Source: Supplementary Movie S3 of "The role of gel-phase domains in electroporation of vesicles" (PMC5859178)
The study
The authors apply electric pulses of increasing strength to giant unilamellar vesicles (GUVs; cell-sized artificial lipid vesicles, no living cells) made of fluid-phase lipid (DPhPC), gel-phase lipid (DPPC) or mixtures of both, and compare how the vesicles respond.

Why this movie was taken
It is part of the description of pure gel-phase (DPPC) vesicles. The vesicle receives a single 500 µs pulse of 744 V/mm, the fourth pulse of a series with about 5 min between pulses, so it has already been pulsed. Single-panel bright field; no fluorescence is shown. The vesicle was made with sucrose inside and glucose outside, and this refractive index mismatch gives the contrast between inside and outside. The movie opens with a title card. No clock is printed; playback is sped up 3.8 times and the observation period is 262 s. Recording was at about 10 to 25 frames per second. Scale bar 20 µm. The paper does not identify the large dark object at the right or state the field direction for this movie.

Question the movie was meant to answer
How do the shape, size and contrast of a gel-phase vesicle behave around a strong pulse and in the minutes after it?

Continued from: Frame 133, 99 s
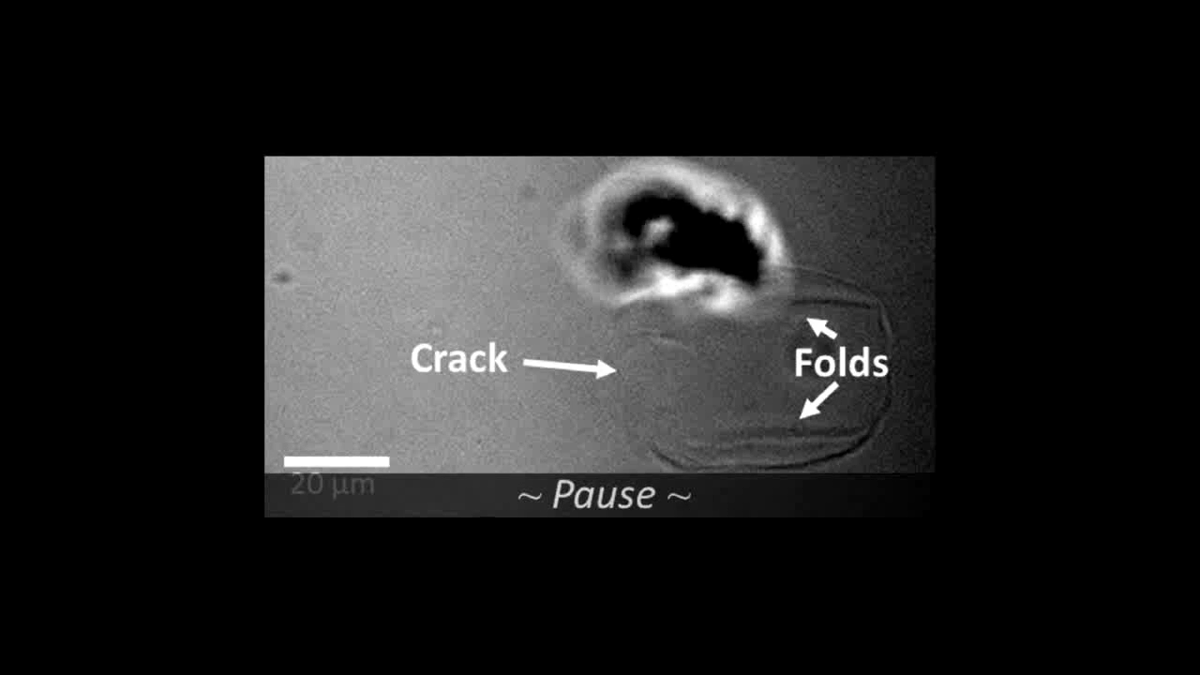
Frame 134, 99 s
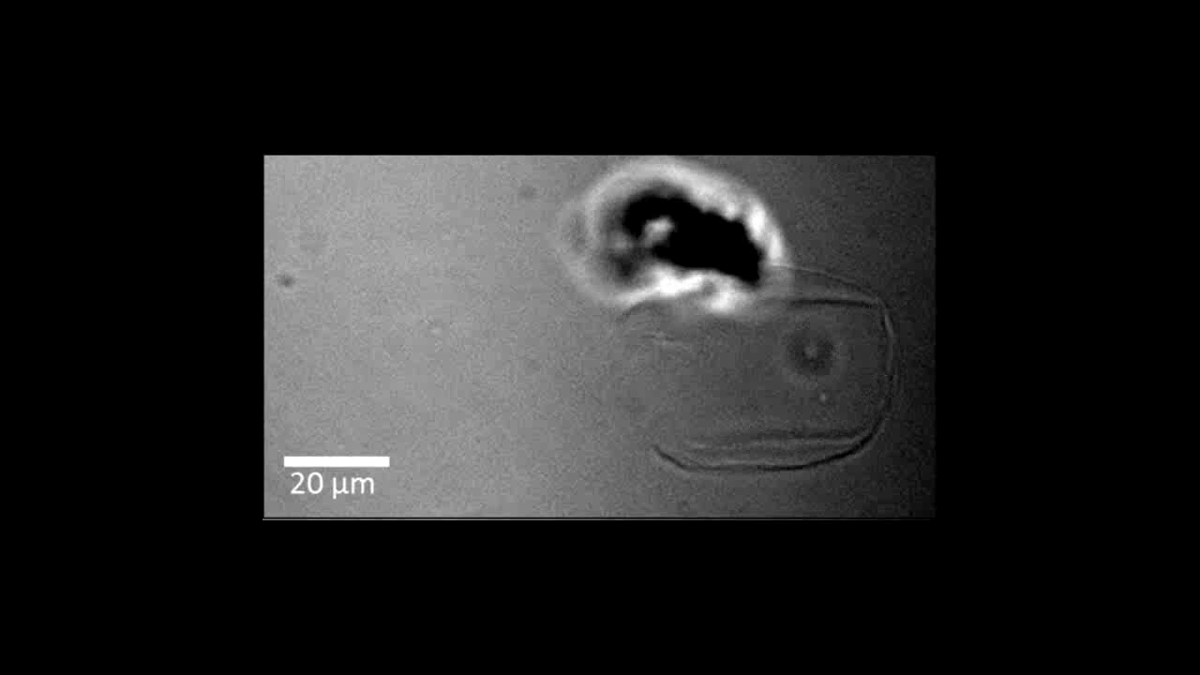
The shell keeps the form the pulse gave it as the pause ends: it is still about 52 µm long, with a flattened cathode-facing end and no return to a sphere. A suspended speck far from the vesicle has shifted slightly, so recording has probably resumed, but too briefly to test recovery.

With the labels gone, the anode-facing rim is missing over a stretch of roughly 25 µm, and the lower rim stops abruptly at its edge. This supports the authors' crack, although in profile a tilted membrane could add to the gap. Line tension would pull a fluid bilayer's hole closed, but gel DPPC can barely flow, so an open fracture is plausible.

The folds remain along both flanks, though the inner line on the lower flank looks fainter, perhaps a slight relaxation. The small round body seen before the pulse still lies within the outline, so if it is enclosed, it has not escaped. The interior matches its surroundings as closely as before, leaving sugar loss unproven.

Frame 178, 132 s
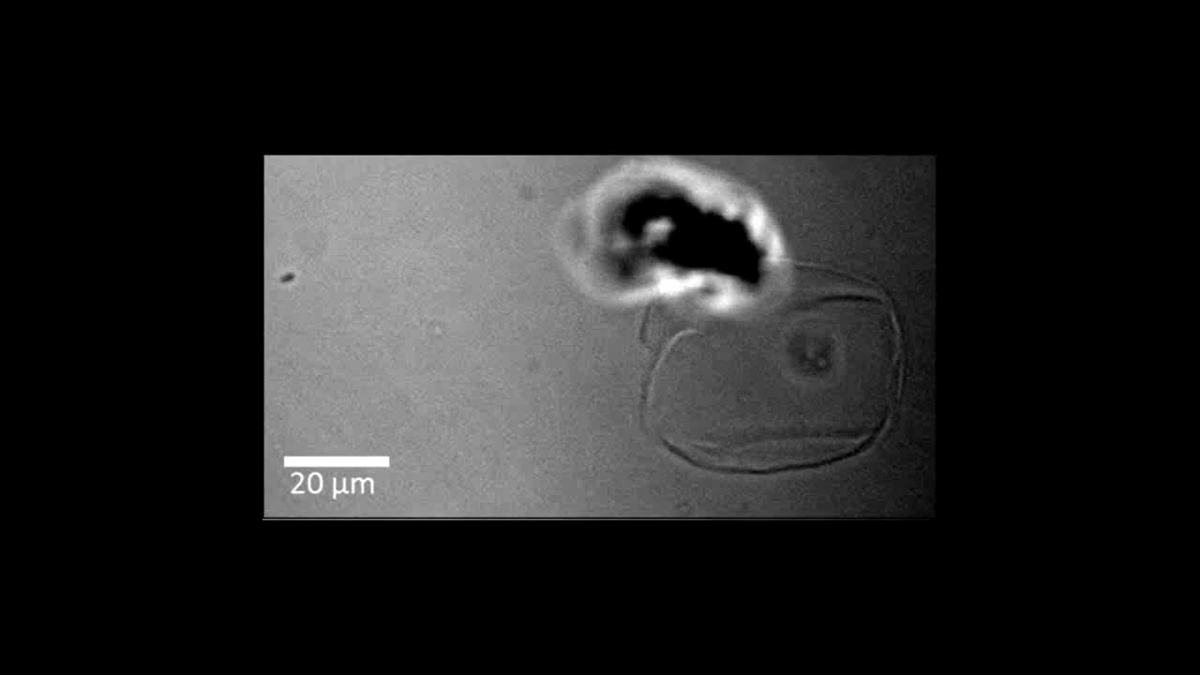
The shell is slowly recovering part of its shape, and its torn anode-facing end regains an outline. That end drew back by about 5 µm, mostly in the first several seconds, leaving the vesicle about 49 µm long. By about 105-110 s a faint, continuous rim already spans most of the gap, and it then strengthens over tens of seconds. Fluid bilayers close visible pores in tens of milliseconds (PMC8188222), so this pace suits viscous gel DPPC, in which elastic recoil and edge tension probably bring the membrane back against very slow lipid flow. A tilted sheet turning back into profile would look similar. The dense object keeps the same sharpness throughout, so refocusing is an unlikely cause of the rim's return; the suspended speck that sharpens probably changes its own depth.

The way the outline joins also changes. For most of the interval the faint rim runs up into a short segment beside the dense object. In the last few seconds a brighter line inside it takes over, and the segment is left outside, forming a Y-shaped junction. This could be an unjoined flap of the crack edge, but a fold in one sheet would give the same picture, perhaps the far end of the flank fold that passes behind the dense object.

The folds on the lower flank persist, while the crease near the dense object has bowed, so relaxation is only partial. Small pores could remain, and sugar loss stays unproven.

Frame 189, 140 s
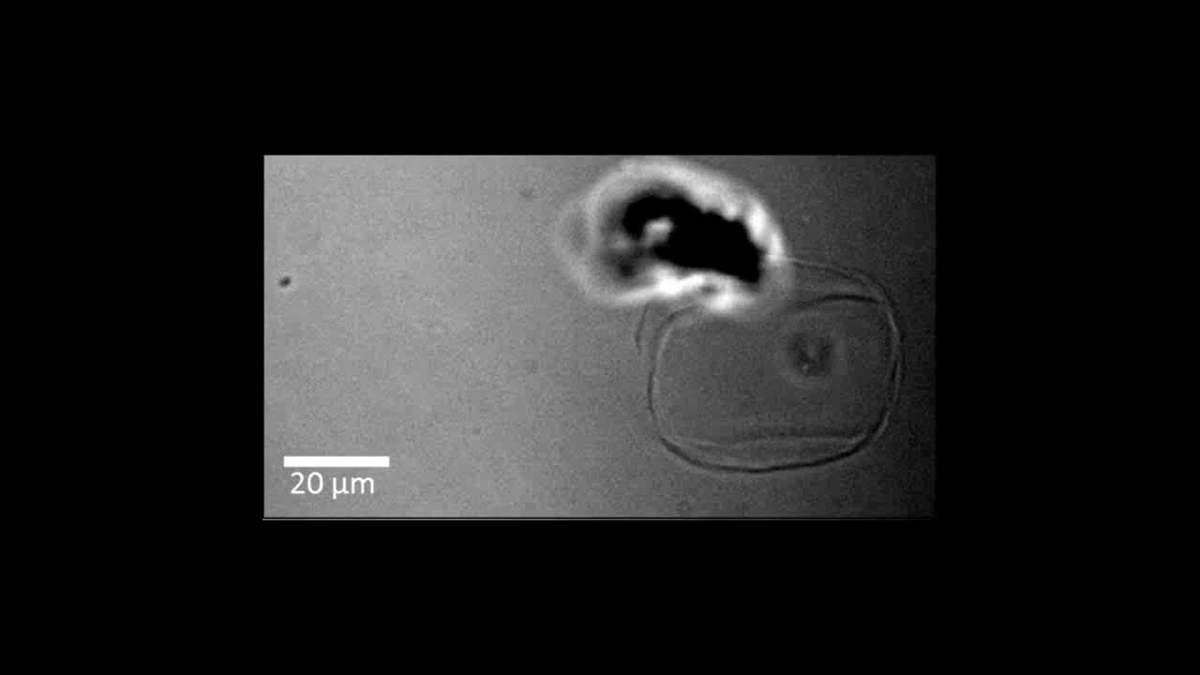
The shell keeps closing its damaged end. At the start of the interval, the free tip of the anode-facing arc curled into the vesicle. Within a second or two that curl opened out, and the arc now runs up into the halo of the dense object, so the visible gap there is gone. The rim then grew darker and smoother, and the end drew in by about another 1.5 µm, leaving the vesicle about 47 µm long. The dense object keeps the same sharpness meanwhile, so this darkening probably comes from the membrane and not from focus.

The quick uncurling probably released elastic stress stored in a bent gel sheet, whereas the slower rounding suits membrane creeping against high viscosity. Closure is not seen to be complete: between the arc and the lower rim, a stretch of about 2-3 µm at the anode-facing corner stays too faint to follow, which could be a remaining opening or only tilted membrane.

The offset segment remains outside the arc, now a little farther from it. It may be an unjoined flap of the old crack edge, or the outer line of a fold whose other part lies behind the dense object, so an overlap, a fold and a clean seal cannot yet be separated.

The flank folds persist, and interior contrast has not clearly changed, so sugar loss is still unresolved.

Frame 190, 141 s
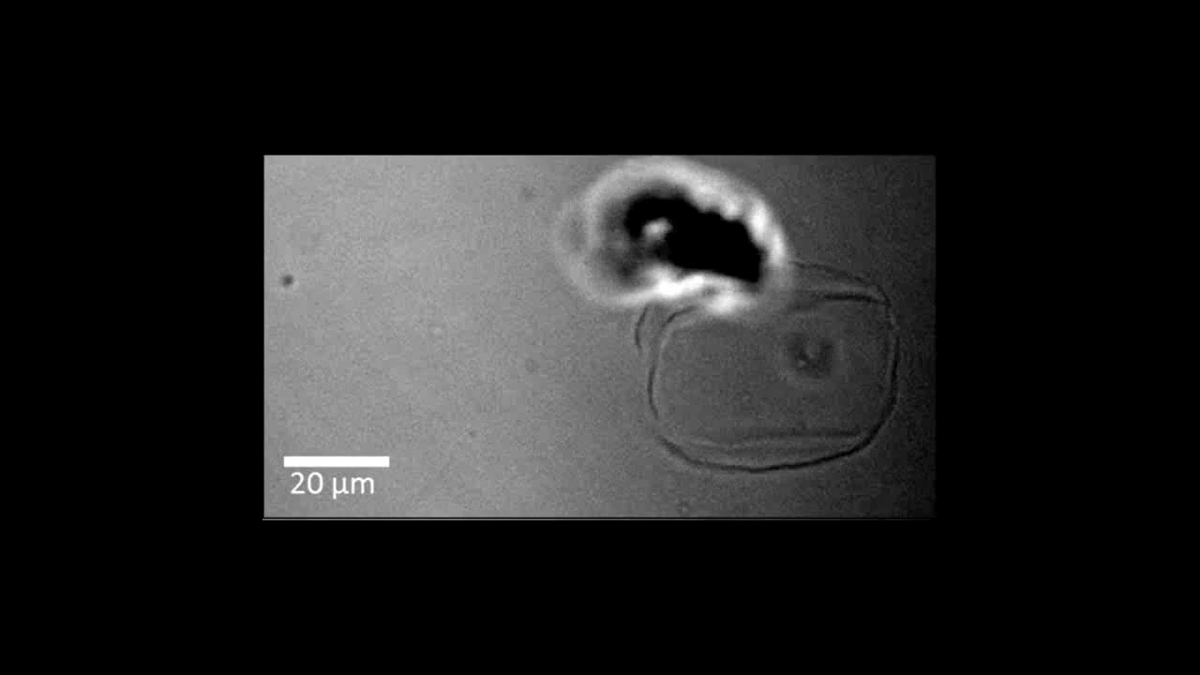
The shell has almost stopped moving: it is still about 47 µm long and box-like, and the arc still runs into the dense object's halo. Compared with its earlier quick uncurling, this near-standstill fits a sheet that has released most of its easily recovered elastic stress and can now only creep, as expected for packed DPPC.

The offset segment outside the arc looks darker and more bent, but the dense object changes its look in the same step, so a small focus shift explains most of this new contrast. The rim's earlier darkening came before the shift, while focus was steady, and still counts toward the membrane coming back into profile.

The segment stays separate from the arc, which fits an unjoined flap, an overlapping lip or the outer line of a fold better than a clean seam, although where it attaches is hidden by the halo.

The flank folds remain, and the interior still closely matches its surroundings, so neither complete resealing nor sugar loss can be established.

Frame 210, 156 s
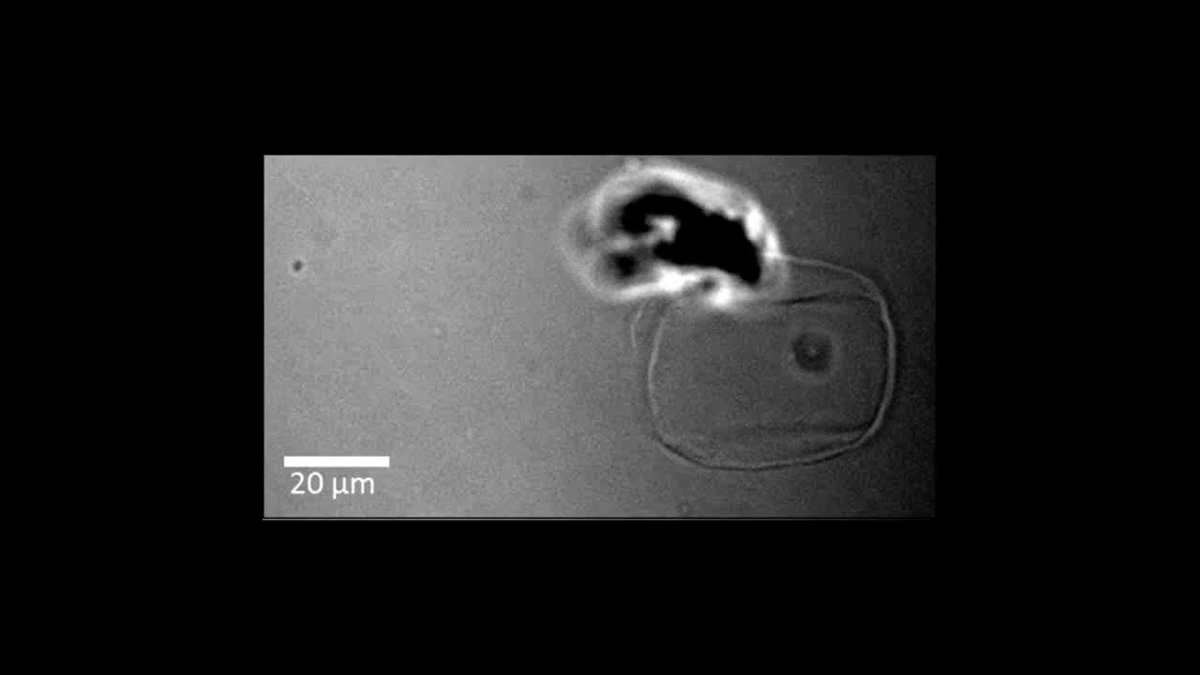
The shell keeps the shape it had settled into: it is box-like, still about 47-49 µm long within the uncertainty of a rim that changes its look, and not visibly rounder at its cathode-facing end. With the quick recoil over, this standstill fits gel DPPC too viscous to pull itself back into a sphere.

The rim turns from dark to bright, mostly between about 149 and 154 s, but the dense object changes its look at the same time, so this is a focus shift and not sugar loss; while focus moves, rim darkness cannot track closure. The shift still helps with the geometry. The segment outside the arc flips along with the rim, so it probably lies at a similar height, near the shell's widest contour, as either a flap of the crack edge or the outer line of a flank fold would. The flank creases stay dark, though the lower one fades, so they probably sit above or below the equator, as folds in the curved shell.

Because the interior matches its surroundings as before, leakage remains unresolved.

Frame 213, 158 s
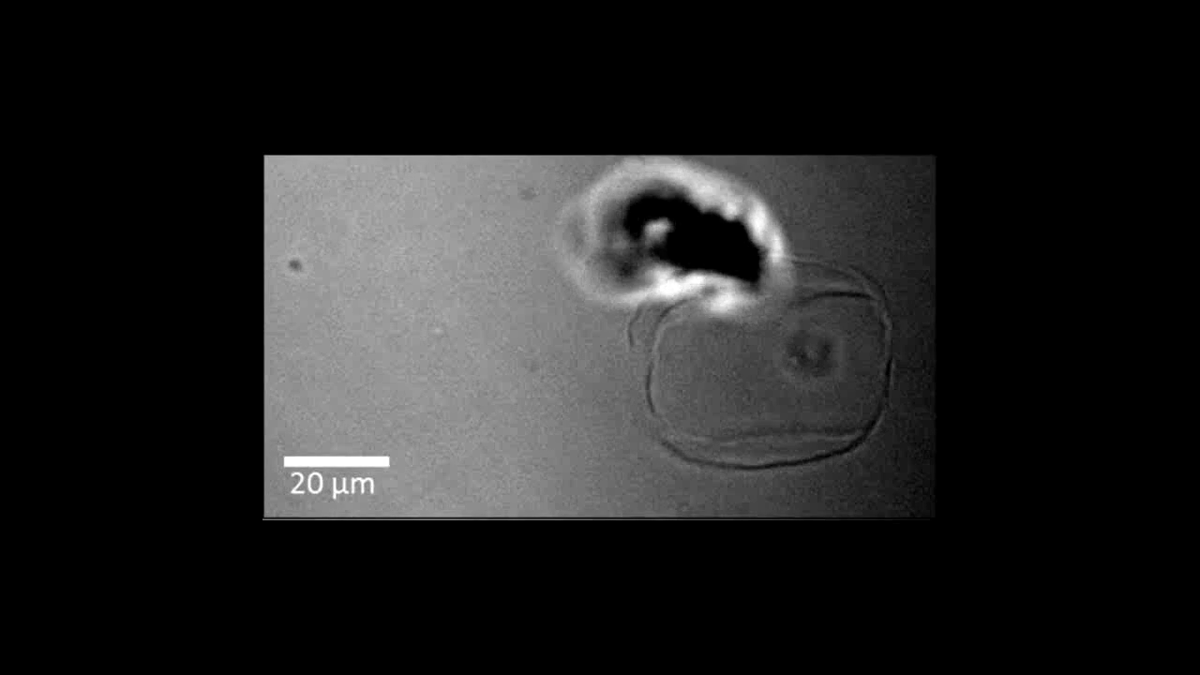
The shell holds its box-like shape and does not round up further, as expected for gel DPPC whose remaining folds relax too slowly to follow over a couple of seconds. Its length stays within a micrometre or so of before, a difference no larger than a change of focus can produce at a thin edge.

Most of the rim swings back from bright to dark as the dense object and the small round body change too, so focus is moving again and the membrane is not gaining or losing sugar. The reversal is not simultaneous: the lower flank darkens first and the anode-facing arc later, so the shell's widest contour is probably warped or tilted, as a buckled stiff sheet could be.

The unjoined segment fades out and returns dark at the same place, still outside the arc, so its disappearance was optical, not reattachment. The lower-flank fold is clearer again, showing that its earlier fading was not unfolding.

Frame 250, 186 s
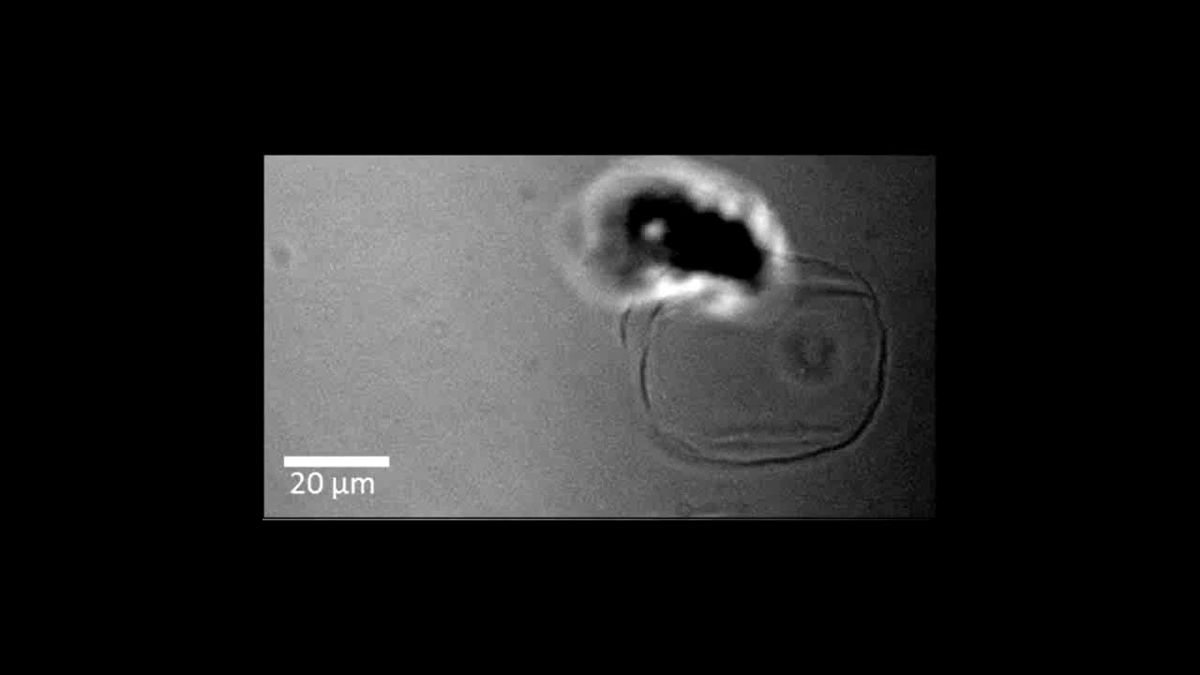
The shell neither rounds up nor visibly reopens here. It drifts slowly toward the anode side by about 1 µm, as one stiff piece. Both ends shift together, so its length stays near 46 µm and its blunt corners survive, as expected of gel DPPC that has nearly stopped creeping. A suspended speck wanders back and forth by about as much and ends only about half a micrometre the same way, so weak flow in the chamber is a likely carrier but is not shown by it.

The segment outside the anode-facing arc travels with the arc and keeps its gap of about 4 µm. This shows that both belong to the shell, held apart by stiff membrane, as a flap of the old crack edge or the two lines of one fold. The corner between the arc and the lower rim still has a faint stretch of about 3 µm, so full closure is not shown there. The dense object does not follow, so my earlier idea that it is attached lipid looks weaker: it may be stuck to the chamber and only overlap the shell, or be loosely tethered. The small round body hardly moves either, so it is probably not fixed to the shell.

The folds persist. The rim is darker than before, but focus has shifted again, so sugar loss remains unresolved.

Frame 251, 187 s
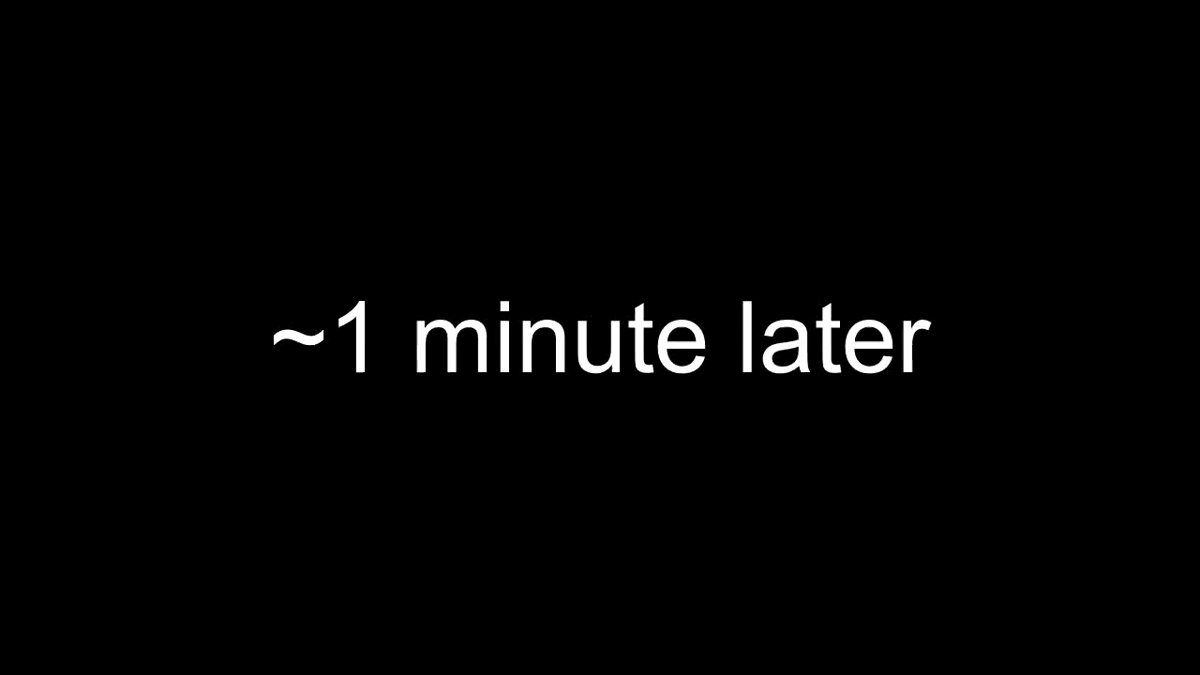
The shell is out of sight here: the authors cut to a card saying about one minute is skipped, so the one-second step in the label understates the vesicle's real recovery time. Just before the cut it was still box-like, about 46-48 µm long, with its flank folds and the unjoined segment outside the anode-facing arc. Any change across the gap will have an unknown course.

The extra minute is still a useful test. If the packed DPPC is only creeping, the corners, folds and segment should persist; marked rounding would mean that slow lipid flow still matters.

Sugars run on a different clock. By a rough diffusion estimate, a hole 1 µm in radius would let a vesicle this size largely equilibrate within some tens of seconds, whereas a single pore of about 10 nm would need tens of minutes. The large crack may therefore already have mixed the sugars before it closed, so unchanged contrast after the gap would not prove a sealed membrane.

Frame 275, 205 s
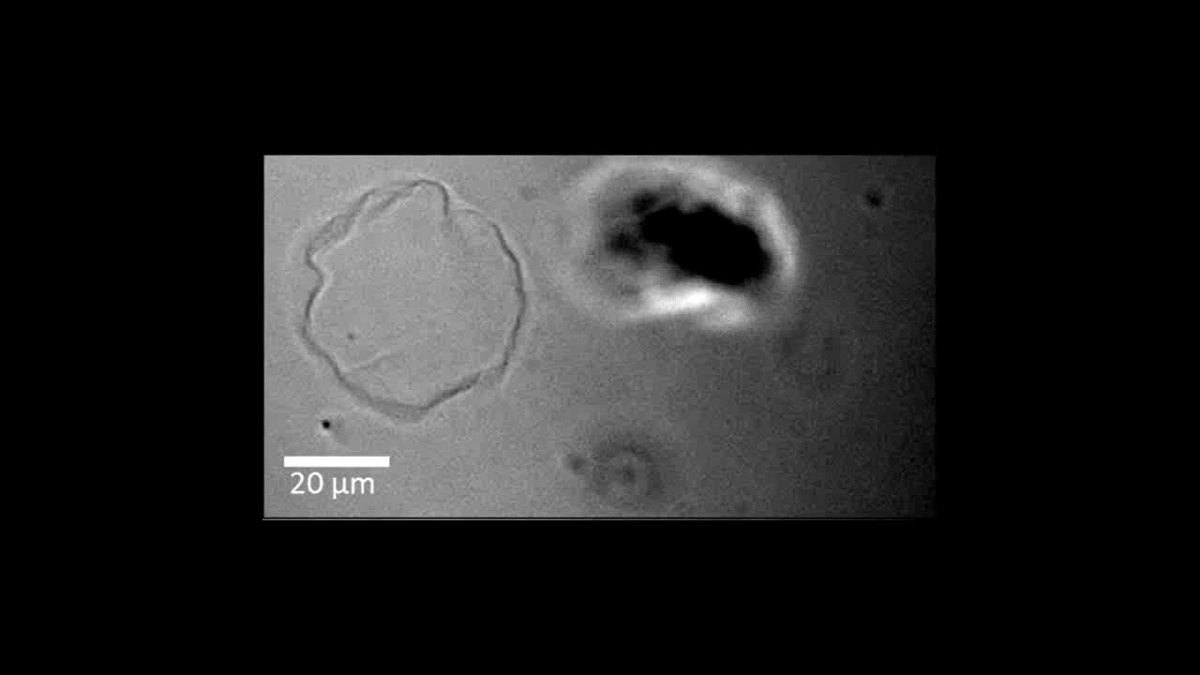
The shell has been carried far during the skipped minute and is rounder but still crumpled. It now lies about 70 µm away, on the anode side of the dense object, presumably moved by flow, and I assume it is the same vesicle. It measures about 42 by 46 µm at its widest points, with a mean near 42 µm, so it is a few per cent smaller than the 44 µm it had before the pulse and far rounder than the box-like 46-48 µm length it had before the cut. My claim that gel DPPC was too viscous to round up further now looks too strong, as slow creep or late elastic unfolding could restore much of the overall shape. The vesicle may also have rolled, showing a different face.

The move settles two questions of attachment. The small round body once seen within the vesicle's outline is still faintly visible at its old place, with no vesicle around it, so it was never enclosed. A clear gap of roughly 8 µm separates the shell from the dense object's halo, so firm attachment to that is unlikely.

Local damage has not smoothed out. The flank away from the dense object has a sharp notch and a doubled contour, and elsewhere a hooked edge turns inward beside a separate rim segment. These fit folds and overlapping lips held by a stiff membrane, though the cut prevents matching them to the earlier segment. Focus also changed across the cut and the vesicle lies in brighter light, so its interior cannot be compared fairly with before; sugar loss and complete sealing stay unresolved.

